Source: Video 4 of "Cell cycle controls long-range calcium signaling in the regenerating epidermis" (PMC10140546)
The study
The authors use two-photon microscopy to film the ear skin of living, anaesthetised adult mice, and ask how calcium signals behave in the basal stem cell layer of the uninjured epidermis and how they relate to the cell cycle.

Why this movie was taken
It is one of several tests in which the cell cycle make-up of the basal layer is altered. Left panel: DMSO vehicle-treated littermate control. Right panel: mouse treated with demecolcine, a drug that blocks microtubule polymerization, used here to stall basal cells in mitosis. Both were imaged 2 days after topical treatment of the ear. Green is the calcium sensor GCaMP6s (brighter when cytosolic calcium is higher); magenta marks the nuclei of basal cells (the paper's nuclear marker is K14-H2B-mCherry). Original frames were taken every 2 s for about 23 min; the movie plays at 80 times real speed and a clock is printed in the frames. Scale bar 25 µm.

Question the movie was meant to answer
How does calcium activity in the basal layer compare between demecolcine-treated and control skin, in amount, place and timing?

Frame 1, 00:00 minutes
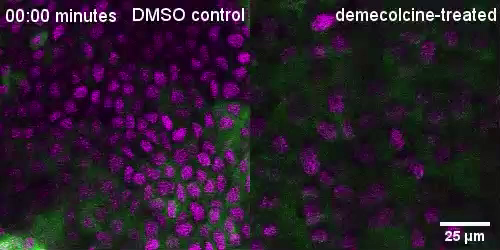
The basal layer of mouse ear epidermis is a sheet of stem cells that divide and send daughters upward to differentiate. Work in skin and other epithelia shows that its keratinocytes raise cytosolic calcium by releasing it from the ER through IP3 receptors, and can pass signals to neighbours through gap junctions, so a rise can stay in one cell or spread as a wave. Demecolcine blocks spindle assembly, so the checkpoint should hold dividing cells in mitosis; the experiment asks whether shifting the cycle this way changes calcium signalling.

At the start, the control sheet is mostly quiet. Its small oval H2B-marked nuclei are closely packed and most cells have low GCaMP6s signal, but a clustered patch at one margin is bright and another group is modestly raised, with an isolated cell or two elsewhere. These may be signals shared between neighbours, though one frame cannot separate them from steady differences in sensor level or from tilt into another layer.

The treated sheet shows only faint, diffuse GCaMP6s and no strongly active cell. Its nuclei are sparser and often larger, which fits disturbed division, but dimmer labelling or a different focal depth could contribute, and mitotic arrest cannot be confirmed at this resolution.

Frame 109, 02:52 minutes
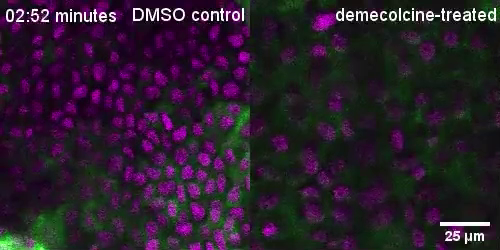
The control basal layer is producing calcium transients that repeat in the same cells. Two adjoining cells, dark at the start, raise GCaMP6s at 00:28, rise again at about 01:30 together with one or two neighbours, and rise a third time near 02:18 before dimming by 02:52. Their nuclei stay in place, so repeated cytosolic rises explain this better than a focus shift. Rises that come on within seconds and return about once a minute fit repeated ER release and refilling, and brightening together probably means coupling through gap junctions, although a shared trigger is possible. Repeated firing of the same basal cells is known from ear skin (PMC5919969). At the opposite margin, a single cell flashes at about 02:06 and dims within half a minute, and the isolated cell that was bright at the start has gone quiet.

A nearby elongated area brightens, fades and brightens again, while the strongest marginal patch stays lit, suggesting sustained elevation or a standing difference in sensor signal or tissue depth.

The treated sheet keeps its faint, diffuse GCaMP6s with no clear cellular transient. Three minutes is too short to conclude that signalling is suppressed.

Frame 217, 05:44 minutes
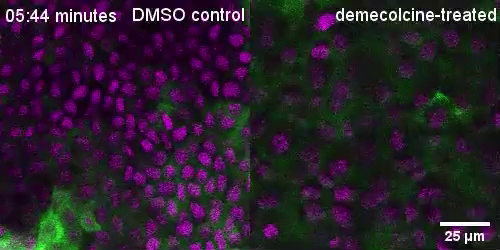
Calcium in the control sheet is rising in a multicellular burst. Beside the bright marginal patch, GCaMP6s fades gradually until about 05:14, then one cell jumps within some 6 s, to be high by 05:20, and several near it flare; one cell roughly 15 µm away peaks near 05:30 and is already fading at 05:44. So a rise this size takes seconds, as expected of ER release, and nearby cells follow within about 10 s, fast enough for sharing through gap junctions, though no travelling front is resolved. The preceding fade shows that much of the signal around that patch is dynamic rather than a standing difference in sensor level or depth.

Elsewhere, cells that fired before fire again. The adjoining pair has a fourth brief rise at 03:22, and the cell at the opposite edge, which flashed at about 02:06, is bright again from about 04:02 and nearly gone by 05:00. Single basal cells and pairs therefore seem to have their own repeating activity.

The treated sheet shows its first clear transient at 05:44: a thin, bent strip of GCaMP6s beside a nucleus, probably the cytoplasm of one or two keratinocytes squeezed between neighbours. Treated skin can therefore still raise calcium, over a small area so far. Its imaging plane is drifting in depth, with early nuclei fading as others come into focus, so earlier silence in these particular cells cannot be assumed.

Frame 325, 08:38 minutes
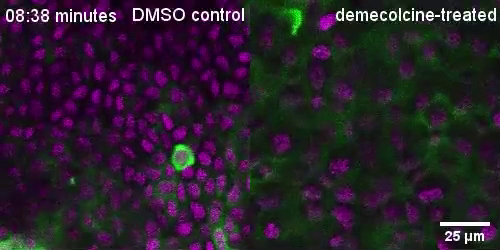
Calcium signalling in the control sheet has shifted from a shared burst to strong rises in separate cells. The multicellular flare has largely subsided by 06:14 and is nearly gone by 06:42, so those cells clear calcium within about a minute, probably by pumping it back into the ER and out of the cell, while the marginal patch stays lit. A small group around a large nucleus rises modestly at 07:40 to 08:08 and fades, and an elongated cell near the far margin climbs from about 08:06. By 08:38 one cell close to the small group, dark 30 s earlier, has a bright ring of GCaMP6s around its nucleus. Its immediate neighbours have not flared so far.

The treated sheet shows a different timing. A narrow, curved cell or part of one at the margin brightens weakly at 06:14, dims, then is intense from about 07:00 through 08:38, suggesting a calcium elevation held for over a minute. No nucleus is clear within it, so its identity and cycle stage are uncertain. The earlier bent strip weakens, with a brief partial recovery at 07:40. The depth drift continues and has brought new cells into view: two or so have lumpy, lobed H2B inside a rounded body with almost no GCaMP6s, the look of condensed chromosomes in a mitotic cell, and they stay dark. Treated activity therefore remains local, but can be strong and prolonged, and it is not in these probable mitotic cells.

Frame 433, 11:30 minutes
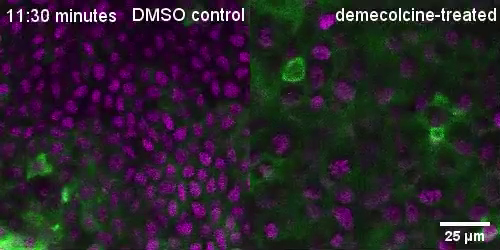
Calcium activity in the control sheet is spreading as a staggered series of single-cell rises. The first cell peaks near 09:06, when another cell about 30 µm away and elongated cells on the opposite side are also lit. A cell close beside the first joins weakly from 09:22 and clearly by 09:36. Cells progressively farther to one side follow by 10:04, as the first fades. The series covers about 70 µm in 85 s, roughly 0.8 µm/s, close to the 0.95 µm/s reported for radially spreading calcium in basal ear skin (PMC5919969), but here many cells between stay dim, so it is not a continuous front. Patchy coupling, released ATP or overlapping independent transients could explain it. Individual rises last about 1 to 1.5 minutes, and by 11:30 mainly one of the late cells remains raised.

In treated skin, the marginal signal broadens by about 09:10, then dims before a nearby compact cell, with no H2B-marked nucleus in view, lights by 10:32 and stays raised through 11:30. A small distant cell joins at 11:30. Cells in treated skin can therefore be active one after another, but fewer take part here, and whether these are basal cells is uncertain because the plane has drifted.

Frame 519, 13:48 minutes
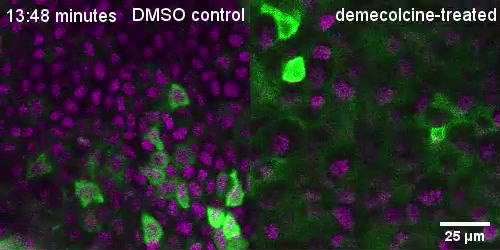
Control cells go from a near-silent sheet to a distributed calcium burst. For about a minute few are active, and the long-lit marginal patch loses most of its GCaMP6s signal, so at least part of that elevation was reversible. One cell rises first, at about 13:10, and partly relaxes; a tight group some 35 µm from it at the margin follows from about 13:22, with weaker rises elsewhere, and by 13:48 ten or more cells are raised across roughly 100 µm. Two cells of the earlier staggered series are among them, so cells can release again a few minutes after clearing. This recruitment is much faster than that series, consistent with gap-junction spread, but the dim cells in between and the separate early sites suggest uneven coupling or several starting points.

In treated skin, a cell at the far margin, with a clear H2B nucleus, flares at about 11:36 and fades within half a minute, so a nucleated treated cell can make a brief, control-like transient. The compact cell lit by 10:32 has stayed raised for over three minutes, strengthening from a rim to an almost filled cell. A branched cell at the nearby margin climbs gradually from 12:16, and the small distant cell stays raised, with brief thin signals around its neighbours. Such persistence suggests prolonged calcium entry or release, or slow clearance. The compact cell shows no H2B, so it is unlikely to be one of the cells held in mitosis; the rounded cells with lumpy H2B stay dark.

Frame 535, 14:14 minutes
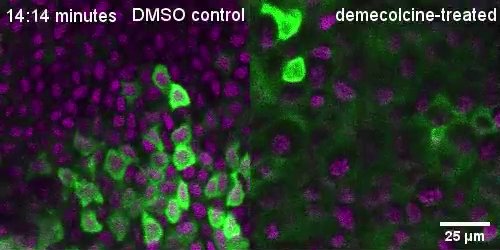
The control burst is growing by recruiting touching neighbours, which strengthens the case for direct cell-to-cell coupling. The cell already raised at the upper edge of the burst brightens, and the cell against it lights by 13:58. In the middle, one cell rises by 13:52, its immediate neighbour within about 6 s, and an elongated cell that brightens at 13:52 is joined by an adjoining one by 14:10. The middle cell is the one that opened the earlier staggered series, and others of that series fire again too. Each step takes roughly 5 to 20 s, slow for simple calcium diffusion, so IP3 passing through gap junctions and triggering fresh ER release is plausible, with ATP release an alternative. Most early cells stay raised, so more than twenty are now active together, although one late recruit fades within about 10 s. Rises begin at several sites and skip some neighbours, so no single front crosses the sheet.

In treated skin, the two strong cells remain high, the compact one dimming at its centre. The small distant cell has lost about a quarter of its signal, so part of that elevation was reversible, while faint rims around its neighbours do not develop into a burst.

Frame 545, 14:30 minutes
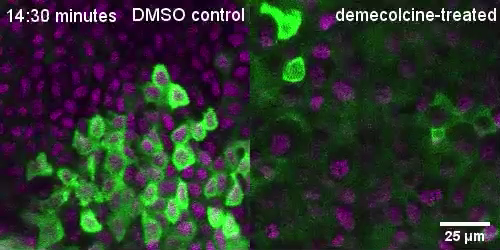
The control burst is filling in and moving outward, with some skipped cells now joining. An outlying cell dark at 14:16 is bright by 14:24. The cell between it and the already active central cells is faint at 14:26 and strong by 14:30. At least some skipped neighbours are therefore able to respond but reach threshold later, plausibly as IP3 or calcium arrives through gap junctions from both sides, or as released ATP builds up.

On the opposite flank, several adjoining cells rise together between 14:16 and 14:24, and another at their edge lights by 14:30. Early cells mostly stay raised, so recruitment outpaces clearance and the active area reaches about 100 µm. Some cells within it, and most of the sheet beyond it, remain dim, so responsiveness or coupling is probably uneven.

In treated skin, the two strong cells stay high, the compact one again dim at its centre. The small distant cell keeps a modest rim, and no neighbours are recruited.

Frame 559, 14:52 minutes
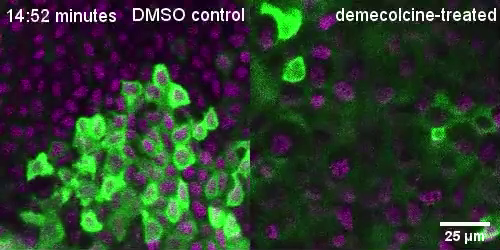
The control burst is still recruiting cells, now mostly by filling gaps and adding cells at its edge. A cell touching one already raised goes from dark at 14:30 to faint at 14:32 and fully bright by 14:36. This abrupt rise suggests regenerative ER release once a threshold is crossed, with IP3 or calcium from the neighbour a plausible trigger. A more central cell climbs over the same few seconds, and the outlying cell on the flank intensifies. Recruitment then slows until about 14:48 to 14:52, when a cell between the upper and central groups lights, as does one beside a thin active strip. The first of these is the recruit that flickered on and off around 14:04, so it can release again within a minute, and this time its rise holds. These late joiners again border active cells, favouring local relay. Most earlier cells remain raised, though a few near the opposite margin dim slightly, and the sheet beyond stays largely quiet.

In treated skin, the two strong cells persist and the small distant cell regains signal, so its calcium can rise repeatedly. The nucleated cell at the far margin that flared at 11:36 lights again by 14:52, without visible spread.

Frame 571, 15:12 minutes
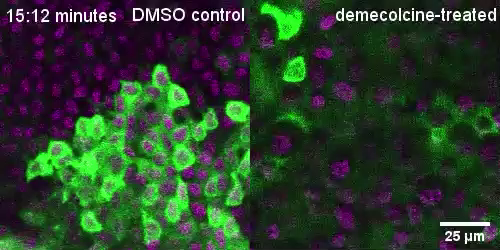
The control burst is still expanding at its edges while its oldest flank begins to recover. A cell touching the outlying active one is faint at 14:52, has a clear GCaMP6s rim by 15:02 and is bright by 15:12, when the cell between it and the central group also lights. The outlier is now joined to the burst through contacting cells, as expected if IP3 or calcium passes cell to cell. The slower climb here, over 10 to 20 s, suggests a gradual approach to threshold. At the opposite margin, a previously dark cell goes from faint to bright between 15:08 and 15:12. Another edge cell rises by 14:58 and is dark again by 15:12, so clearance can be fast, while most neighbours stay raised. An elongated early cell near the lower flank has nearly faded.

In treated skin, the two strong cells persist, but the far-margin cell fades over about 20 s. A thin curved strip, wrapped around a rounded dark cell, brightens at 15:12 as the small distant cell dims by a quarter. The strip is probably a neighbour's cytoplasm pressed against the rounded cell, which itself shows no rise.

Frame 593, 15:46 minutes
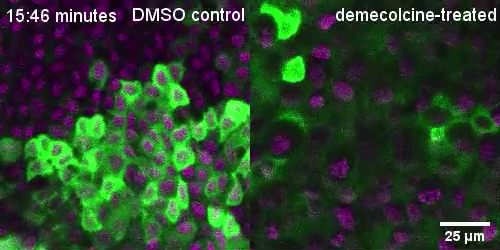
The control burst is still moving outward, with its flank relaying calcium one cell layer at a time. Two cells touching the flank are dark at 15:20, faint at 15:28 and bright by 15:34, and the next cell out rises between 15:40 and 15:46. Steps of roughly 10 s per cell fit IP3 or calcium crossing gap junctions and triggering fresh ER release. At the opposite margin, a cell against the bright one joins by 15:18. Another beside the upper group climbs slowly and stays modest. Yet a cell about one cell width beyond that group also lights by 15:46 without an active cell touching it, so released ATP, or a contact outside this plane, may help. Meanwhile early cells at the lower edge have largely faded, so recovery overlaps with recruitment.

In treated skin, the two strong cells persist, the compact one filling again by 15:34. A small ring-shaped neighbour of the small distant cell brightens from 15:18, peaks near 15:26 and fades by 15:50, while the small distant cell strengthens to a peak near 15:42. The second rise follows the first by about 15 s, so local transfer is possible, but one pair proves little and the rise goes no further.

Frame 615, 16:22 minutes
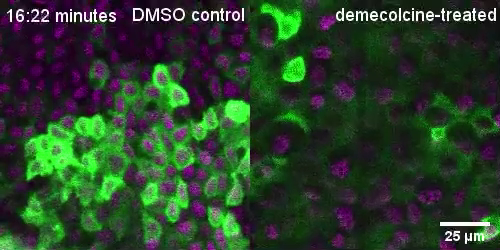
The control burst is recovering in its centre while its flank still recruits and some faded cells fire again. Several central cells and one in the upper group lose GCaMP6s signal as calcium is cleared, but the flank cluster intensifies. A dark cell wedged between that cluster and the neighbouring bright pair is faint by 16:06 and bright by 16:22. This slow rise beside active cells fits IP3 or calcium arriving through gap junctions. Below the cluster, a small group that had been active from about 14:20 to 15:05 and then dimmed lights again by 16:00 and strengthens to 16:22. That is a second release after about a minute of partial recovery, so the trigger there persists and the ER has probably refilled enough to respond. Well above the burst, a cell not touching any active one lights near 16:00 and dims. The rounded cell at the near margin disappears between 15:52 and 16:00.

In treated skin, the two strong cells persist, the compact one paler inside. The far-margin cell lights a third time by 15:52 and stays raised for 30 s, without visible spread. The curved strip peaks around 16:00 to 16:06 and weakens. Activity remains scattered, with no shared burst.

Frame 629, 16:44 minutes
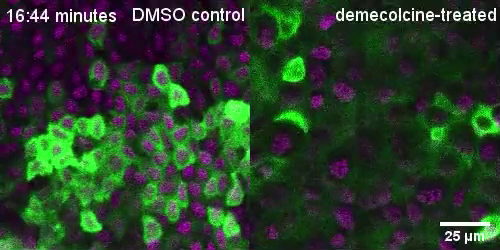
The control burst has passed its peak and is clearing calcium unevenly while some cells release again. Central cells and the smaller pair near the long-lit margin lose GCaMP6s signal, and a bright cell beneath the flank fades steadily from 16:24 to 16:44, as expected if pumps now outpace release. The flank cluster and the upper pair stay high, so recovery does not simply follow the order of activation. One lower cell, bright until about 15:50 and then half-dimmed, goes bright again between 16:24 and 16:32, a second release within the same burst. Beyond the burst, a cell at the far margin rises by 16:32 with no active cell touching it in view; it is the one that fired alone at about 02:06 and 04:02, so independent firing is a fair explanation. Another well above the main group brightens again after its rise near 16:00. Released ATP or contacts outside this plane remain possible for both.

In treated skin, the large marginal cell finally dims to a rim while the compact one persists. The curved strip rebounds strongly by 16:32, and the small ring-shaped cell that had peaked near 15:26 brightens again, forming a bright ring by 16:38. More treated cells are now lit than early in the film, but they are scattered, and since the plane has drifted in depth this need not mean the tissue itself has become more active.

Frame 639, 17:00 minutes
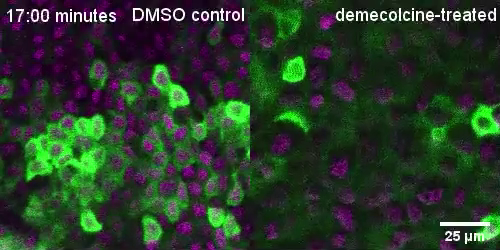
The control burst is now mainly in its clearing phase, with calcium falling over about 15 s across a broad area rather than as a receding front. GCaMP6s drops in the central cells, the small group below the flank and the lower cells near the long-lit margin, and that margin loses much of its own signal by 17:00. The flank cluster, the upper pair and one lower cell stay strong, so neighbours that share a burst differ in how long they sustain release or how fast they pump calcium away. The distant cell well above the burst fades again within about 15 s. No new cell joins clearly; the one between the upper pair and an isolated active cell, which had dimmed from its earlier high level, starts to regain its rim by 17:00, a repeat release rather than a new recruit.

In treated skin, the large marginal cell keeps fading, the curved strip thins and the small distant cell dims, while the nearby ring-shaped cell strengthens. The compact cell remains high. Activity is still cell by cell, without a coordinated rise or recovery.

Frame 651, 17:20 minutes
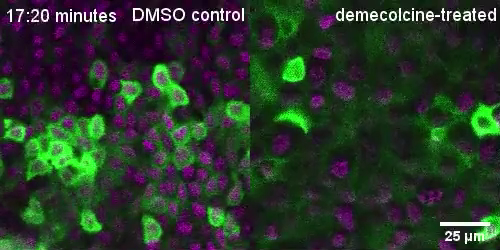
The control sheet keeps clearing calcium, yet several cells release again and one new cell joins. The cell between the upper pair and the isolated active cell returns to full brightness within about 10 s, and a neighbour of the pair that had faded rises faintly again by 17:20. Two central cells also regain modest GCaMP6s rims. These repeat rises come one to two minutes after the earlier peak, which fits partial ER refilling while some IP3 remains. The true newcomer lies beyond the flank: dark at 17:12, it is clear by 17:16 and bright by 17:20. A dim cell appears to separate it from the cluster, so released ATP, an unseen contact or independent firing could explain it. Within the flank cluster, an upper cell dims while the one touching it stays high and another deeper in the cluster brightens, so clearance is set largely cell by cell.

In treated skin, the compact and ring-shaped cells stay high and the curved strip thickens and rebounds. Thin profiles around the small distant cell strengthen slightly, but no shared burst develops.

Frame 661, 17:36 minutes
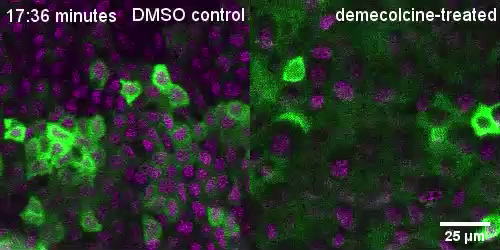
The control burst is clearing calcium across most of its area, while a few late cells hold or strengthen their rises. The regained rims in the central cells are gone or nearly gone by 17:28, so that second release was brief. The neighbour of the upper pair also fades, and one cell of the pair dims while the other stays high. In the flank cluster, the cell that lit at 16:06 to 16:22 and had dimmed since about 17:00 flares again within seconds of 17:20 and remains bright as cells below and beside it lose GCaMP6s signal. Touching cells therefore still differ in timing, as expected if each sets its own balance of IP3-driven release and pumping. The recruit beyond the cluster is brighter still by 17:36, but its neighbours do not follow.

In treated skin, the compact and ring-shaped cells persist, the curved strip thins, and profiles around the small distant cell strengthen until 17:32 and then fade, without recruiting a wider group.

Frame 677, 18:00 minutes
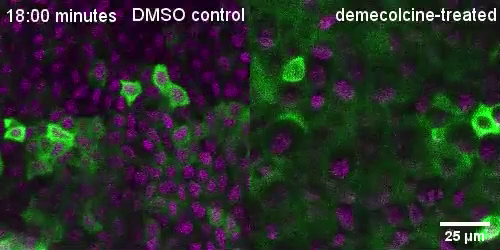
The control burst is breaking down into a few isolated active cells as most of the flank cluster returns calcium toward baseline. GCaMP6s falls there gradually over about 20 s, first in the lower members and latest at the upper edge opposite the outlying recruit, while the cell that flared at 17:20 stays high beside its fading neighbours. Sustained release in that cell evidently no longer recruits them; their IP3 receptors may be refractory or their stores depleted, or coupling may be weak. The lower cells and the margin opposite the cluster also fade. In the upper pair, the dimmed cell regains a strong rim by 17:54, so individual cells can still re-release calcium during recovery.

In treated skin, the ring-shaped cell persists, the compact one pales inside and the curved strip thins. Around the small distant cell, a thin neighbouring profile brightens by 17:48 and another strengthens by 18:00. This may be weak local relay, but it remains confined to a few cells.

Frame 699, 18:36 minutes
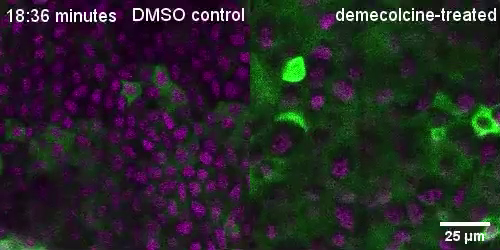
The control burst is now ending, about five minutes after it began, as calcium falls in nearly every remaining active cell. In the upper pair, one cell fades by 18:14 and its partner by 18:26, while the isolated active cell, the flank cluster and its outlying recruit fall gradually to weak rims or haze by 18:36. Clearance over 10 to 30 s fits pumping into the ER and out of the cell. One cell at the edge of the cluster, high from about 15:46 to 17:20 and since faded, rises modestly at 18:20 to 18:26 and fades again. It can therefore release once more, but its late, weak rise starts no new round, probably because neighbours are refractory or little IP3 remains.

In treated skin, the compact cell goes from pale-centred to filled and the curved strip strengthens, while the ring-shaped cell persists. The compact cell's reversible filling suggests rising calcium or a shifting optical section. In ear skin, GCaMP3 stays out of the nucleus in basal cells but fills both compartments in granular cells (PMC5919969), so this cell, which lacks an H2B nucleus, may not be basal. Profiles around the small distant cell fade, and a far-margin cell dims. Treated cells outlast the control burst without sharing one.

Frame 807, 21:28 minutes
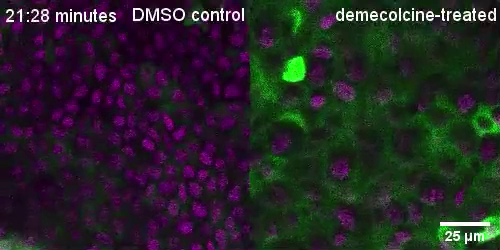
The control sheet returns to near silence after its burst. The last weak rims fade by about 19:34, and almost no cell rises over the next two minutes, while nuclei stay recognisable, so lost focus is unlikely to explain the quiet. ER refilling or IP3 receptor recovery may impose such a pause, but the lull before the burst shows that quiet also occurs without one.

Treated cells keep signalling, separately and at different paces. The compact cell has now stayed raised for about 11 minutes, which suggests sustained calcium entry or failed clearance from stress, or the long rise of a differentiating cell, since single granular cells in ear skin hold calcium high for about 40 min before cornifying (PMC5919969). The ring-shaped cell persists but weakens. A crescent of cytoplasm rises slowly from about 18:45, flashes near 19:52 and is almost gone by 21:00, so some treated cells still clear calcium. It curves around a rounded, dark cell whose H2B is lumpy and condensed, probably a cell held in mitosis; the flash is in the crescent, most likely a neighbour pressed against it, and the rounded cell stays dark. From about 20:48 the small distant cell dims as diffuse GCaMP6s appears around its neighbours, possibly brief local relay; it subsides by 21:28. Cells at two separate margins brighten by then, without a shared burst.

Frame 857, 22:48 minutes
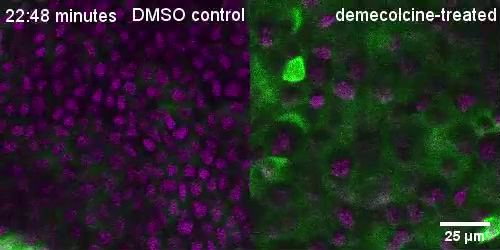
The control sheet stays almost silent, now more than three minutes after its last rims faded. Only a faint thin profile flickers, and the marginal patch regains some GCaMP6s by 22:48, without recruiting neighbours.

Treated cells keep turning over one by one. The small distant cell flares again by 21:42 and is diffuse by 22:10, so it can still release and clear calcium within about 30 s. The ring-shaped cell, raised for about six minutes, weakens from 22:24 to a faint partial rim by 22:48; its neighbour's nucleus stays visible, which favours late clearance over focus loss. A margin cell climbs gradually to a bright edge over the last 40 s, while the curved strip around a rounded cell brightens near 22:10. The compact cell persists, paler inside.

Across this one pair of fields, control cells share rises in bursts separated by quiet, whereas treated cells signal locally and often for minutes. In the treated field, the rounded cells with lumpy, condensed H2B, probably held in mitosis, show no rise for as long as they are in view, so part of the sheet may simply be unable to take part. Reduced coupling or altered release and clearance in the other cells could add to this. The treated plane has drifted until few of its first nuclei remain in view, so early and late activity there come from different cells.

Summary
Basal keratinocytes probably raise cytosolic calcium by ER release, recruit neighbours through gap junctions or released ATP, then pump calcium away. In the control sheet, the same cells fire repeatedly: one pair at 00:28, 01:30, 02:18 and 03:22, one margin cell at 02:06, 04:02 and 16:32. Several adjoining cells flare within seconds at 05:20, and a staggered series runs from 08:38 to 11:30 at about 0.8 µm/s. After a lull, a burst starts in one cell near 13:10. It has several starting sites, includes cells of the earlier series, grows mostly by recruiting touching cells in steps of about 5 to 20 s, and is largest near 16:10. Rises in it typically last 1.5 to 3.5 minutes, and some cells release two or three times. It has faded by about 18:36 to 19:34, and near silence follows.

Treated cells show little until 05:44, then signal singly or in very small groups. Some rises clear within a minute, others last many minutes; one compact cell stays raised from 10:32 to the end. No shared burst forms. Cells with lumpy, condensed H2B in rounded bodies, probably held in mitosis, stay dark while in view, and active crescents beside them (16:32, 19:52) seem to be neighbours pressed against them.

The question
The movie answers this partly. In amount, far more control cells participate: about 30% of the control field is strongly lit at the burst's peak, against about 5% of the treated field at its highest. In place, control activity spreads through contacting cells over more than 100 µm, while treated activity stays scattered (13:48, 15:46, 17:20). In timing, control rises are grouped, with quiet between; treated rises are asynchronous and often prolonged. Demecolcine thus accompanies loss of spread, and the probable mitotic cells are silent. The main caution is depth: the treated plane drifts until few of its first nuclei remain in view and diffuse GCaMP6s has doubled, while the control plane holds. So the treated sheet's apparent gain in activity, including being the busier field at 22:48, may reflect layer rather than time, and several long-lit cells lack an H2B nucleus and may not be basal. One field per condition and other effects of microtubule loss also limit the link to cell cycle stage.

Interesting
The compact treated cell stays raised for over 12 minutes, fills its whole outline and shows no H2B. In ear skin, single granular cells hold calcium high for about 40 min before cornifying, with sensor in nucleus and cytoplasm, whereas basal transients last seconds to minutes (PMC5919969). A differentiating cell therefore fits at least as well as a stressed or dying one. The persistence is clear, the identity uncertain. Longer z-stacks with differentiation and death markers would test this.

Control cells clear calcium in an order almost unrelated to their recruitment, and many rise again within the burst: the group below the flank dims near 15:40 and refires by 16:00, and a flank cell flares again at 17:20 beside fading neighbours. Uneven IP3, store refilling or receptor recovery could explain this. I am fairly confident of the repeat release, less of the cause. Local IP3 uncaging with an ER calcium sensor would separate these.

Whether Cx43, the main connexin of basal keratinocytes (PMC7602205), carries the local relay is open: in this study's film of Cx43-deficient skin, dense clusters of dozens of cells still fire together. The densely nucleated sheet above the burst is mostly dark, yet scattered cells there do fire (00:28 to 04:02, 15:46, 16:32), so the sensor works in at least some of it and lower coupling or excitability is plausible, with low confidence. Dye transfer and connexin staining would map coupling.

